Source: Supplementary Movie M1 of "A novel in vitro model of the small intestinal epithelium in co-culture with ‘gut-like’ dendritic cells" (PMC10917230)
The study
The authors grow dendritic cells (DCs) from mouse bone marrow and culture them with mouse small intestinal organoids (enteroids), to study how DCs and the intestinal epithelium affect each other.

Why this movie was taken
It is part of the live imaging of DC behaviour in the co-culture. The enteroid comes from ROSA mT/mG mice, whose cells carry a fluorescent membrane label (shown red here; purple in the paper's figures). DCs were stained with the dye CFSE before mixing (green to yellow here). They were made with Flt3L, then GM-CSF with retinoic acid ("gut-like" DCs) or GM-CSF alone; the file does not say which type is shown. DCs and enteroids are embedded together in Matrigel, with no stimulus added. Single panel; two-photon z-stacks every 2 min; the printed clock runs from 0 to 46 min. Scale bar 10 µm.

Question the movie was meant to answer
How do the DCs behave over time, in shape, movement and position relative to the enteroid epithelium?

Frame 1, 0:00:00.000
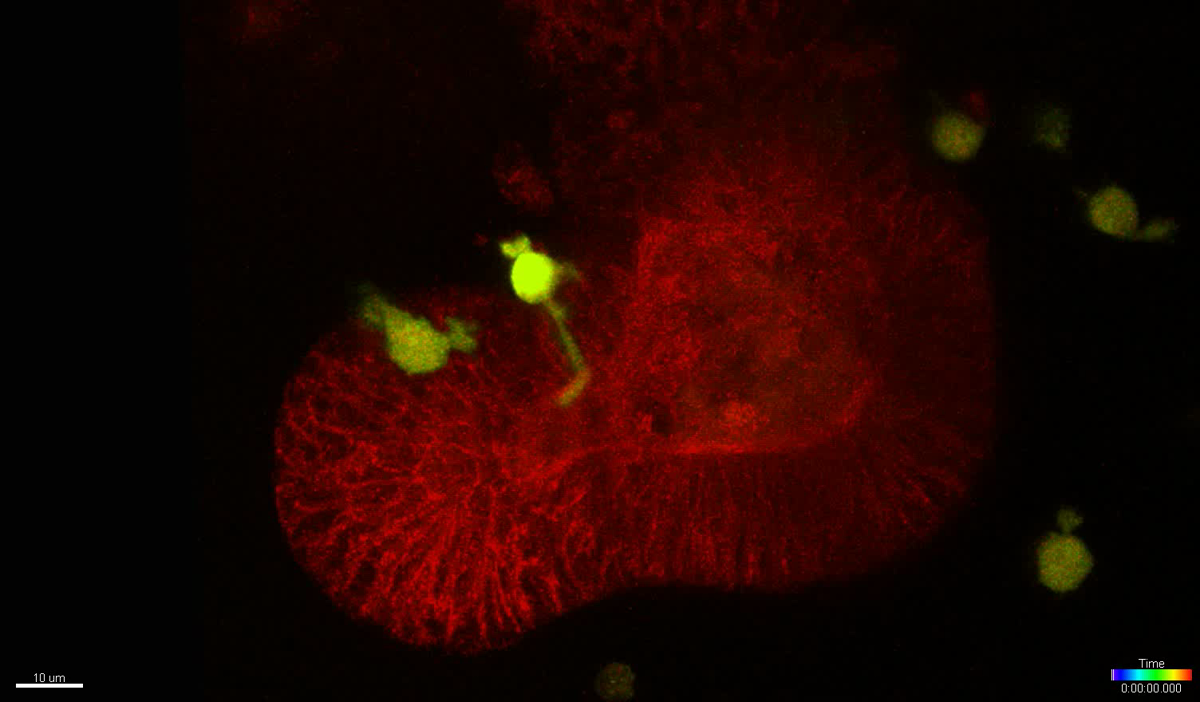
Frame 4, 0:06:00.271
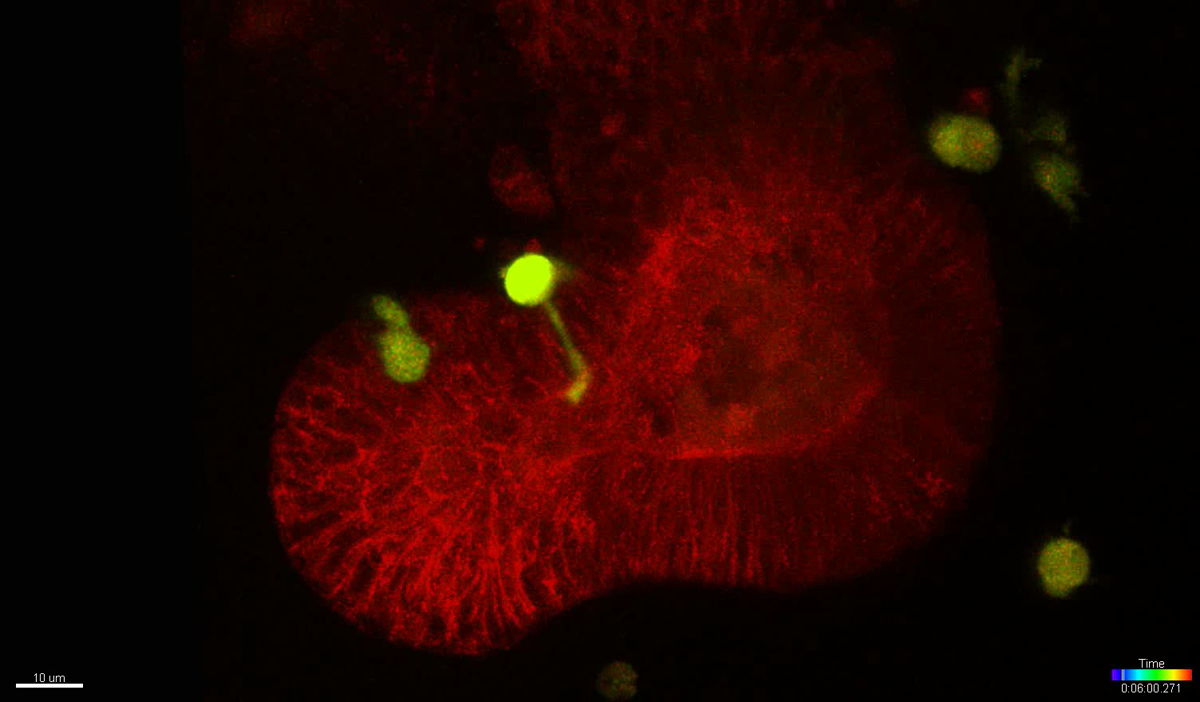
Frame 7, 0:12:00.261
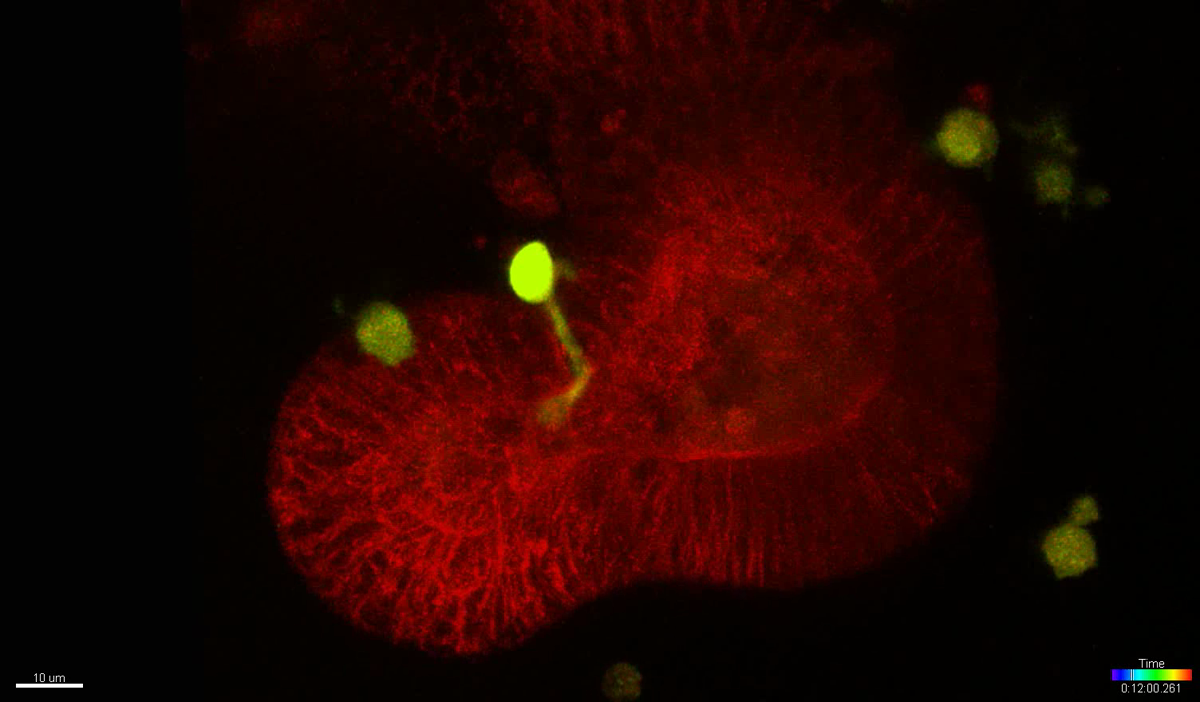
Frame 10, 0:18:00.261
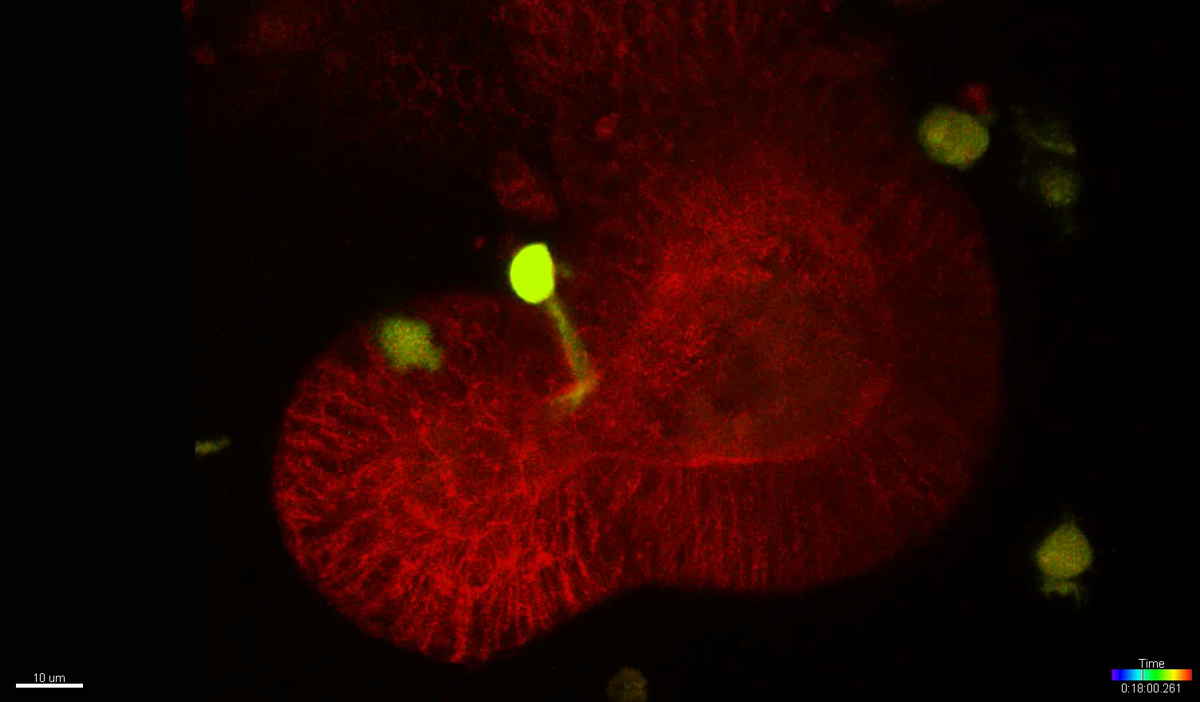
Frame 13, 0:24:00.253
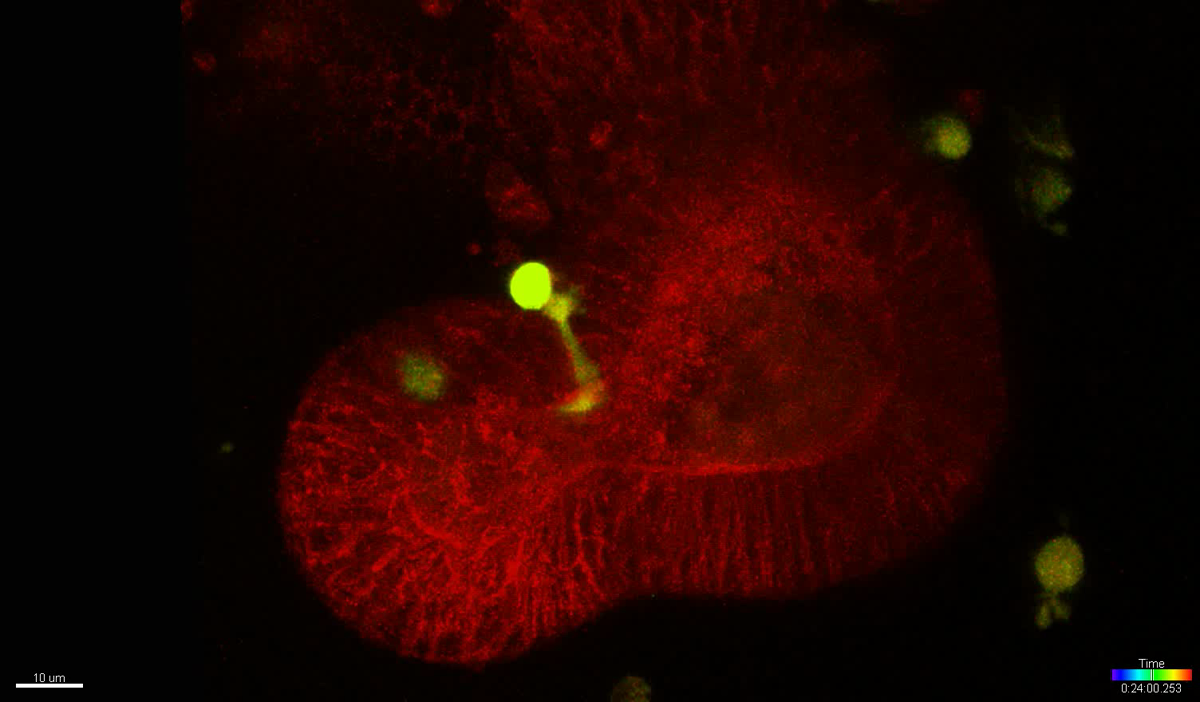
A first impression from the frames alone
The process repeatedly regrows its tip from one elbow, in about the same direction. Frames: the tip extends at 10-12, 16, 24 and 28-30 min and shortens at 14, 20, 26 and 32-34 min. Each large extension leaves the elbow toward the bud interior, and a faint new tip restarts there at 46 min. Established knowledge: exploratory protrusions often change direction between extensions. Inference: a retained adhesion, a groove in the epithelium or a gap between cells gives the probe a reusable path, so one spot is sampled repeatedly instead of a wide area. The extensions come roughly 6-8 min apart, but there are too few to call a rhythm.

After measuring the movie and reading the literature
Dendritic cell probe reappears from one bend
In one dendritic cell attached to a mini-gut, the tip of a process in the gut wall lengthens and shortens in view four times in about 30 minutes, always to the same side of one bend, before the process shrinks; whether the tip truly retracts each time or swings out of view cannot be settled from this movie.

What cannot be settled comes first: this is a rendered 2D view, so true retraction of the tip cannot be told from a tip that leaves the section. The original z-stacks are needed. The evidence is one process in one cell, with four bouts, or three at stricter thresholds.

The cell sits on the outside of the enteroid with one straight process in the epithelium, whose far end bends toward the bud. The visible process reaches 16-21 µm at 10-12, 16-18, 24 and 28-30 min and falls to 11-15 µm between. A registered box on the bud side fills in every bout; boxes on the other side and ahead stay empty. The bend stays within about 1.5 µm after drift correction. The core observation is real.

Three parts need correction. The side is constant but the angle turns from about 45° to 20°. The shortenings are mostly partial. The restart at 46 min is not supported, since the process has by then shrunk to 8-9 µm and ends short of the bend. There is no rhythm.

Is it growth and retraction? For: in six of six short frames no remnant rises above control patches, and body area rises in four of four shortenings. Against: in the same four shortenings the signal lost from the tip does not appear in the bend or shaft; the tip is diffuse at 10, 12 and 16 min; and a neighbouring cell fades out of the view completely. Focus jitter is unlikely, but tilting is not excluded.

The simplest reading of the bend is anatomical. Figure 4 shows this same cell with the apical surface drawn across the process near the bend. A red line persists there when the tip is short and late in the movie lies at 15-21°, as did the tip. This is suggestive only: the line is no more coherent than random epithelial windows and could not be measured early. A fixed pore and a narrow lumen would give a reusable path without special adhesion, which is untested.

The authors already call the luminal part motile and suggestive of sampling, and print extended and withdrawn frames. They do not report the fixed bend, the count or the constant side. Repetitive dendrite cycling is known in Langerhans cells, and slow oscillation in epididymal basal cells. What remains is a measured detail of a reported behaviour in one cell.

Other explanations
1. The tip swings out of the displayed section (about 35%; may explain some bouts). FOR: the bud DC fades to nothing by 34 min, so the view behaves like a section; the tip is diffuse at 10, 12 and 16 min; tip signal is lost, not moved into the visible shaft, in 4 of 4 shortenings; body profile shrinks when the process is long (rho = -0.61, p = 0.012, uncorrected). AGAINST: no dim remnant in 6 of 6 short frames, which a sharp section would also give; shaft and elbow stay in view. Not excluded.

2. Frame-to-frame focus jitter (about 5%). AGAINST: in 22 of 22 triples and 3 of 3 regions, frames t-1 and t+1 never match better than adjacent frames, with a measure that decays clearly with time (0.88 to 0.57 in the bud); three neighbouring DCs do not covary (p 0.21-0.41). FOR: red brightness covaries in 1 of 3 regions (bud, rho = -0.58, p = 0.018, uncorrected).

3. Drift, bleaching, repeated frames (<2%): drift removed, signal returns, frame differences 2.35-3.08.

4. A retained adhesion (first reader): untested; the movie cannot separate it from a fixed pore between cells.

5. Body contraction pushing cytoplasm into the process (about 3%, as cause): body area changes fit in 4 of 4 shortenings, but the body is saturated and tilt fits equally.

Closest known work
Nearest: PMC10917230 (source; opened). Same cell and motile luminal tip. Left as new: the count, the fixed bend and the constant side, measured in one cell.

PMC2583051 (opened, passages): Langerhans-cell dSEARCH, repetitive dendrite extension and retraction by a sessile DC in epithelium. Same kind; no fixed elbow or luminal crossing in the passages read.

PMC4754344 (opened, passages): epididymal basal-cell axiopodia cross tight junctions and oscillate (period about 135 min in the example, amplitude about 5-7 µm). Same idea; other cell type, far slower.

PMC3369929 (opened, passages): filopodia of infected DCs pivot at their base on repetitive arcs; different structure, much faster.

PMC8076022 (opened): colonic macrophage balloon-like protrusions do not enter the lumen, unlike trans-epithelial dendrites.

PMC2118427 (tried from memory as the intravital TED paper): not available, so prior description of repeated re-extension is unchecked.

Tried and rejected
Rhythm: none (p = 0.30). Signal exchange between outer tip and shaft: none (rho = -0.12 all frames; 0.38, p = 0.15, first 16), and no recovery in elbow or shaft in 4 of 4 shortenings. Focus jitter by texture triples: rejected. First elbow finder (rightmost point) failed once the tip was gone; replaced by a traced path, used only where the bend is clear. Early red-line orientation of 39-41° dropped, because it disappears when tip pixels are masked. The tip's orange colour is not evidence of acquired membrane: gel DCs far from it show a red/green ratio of 0.93-0.95 from the dye alone.

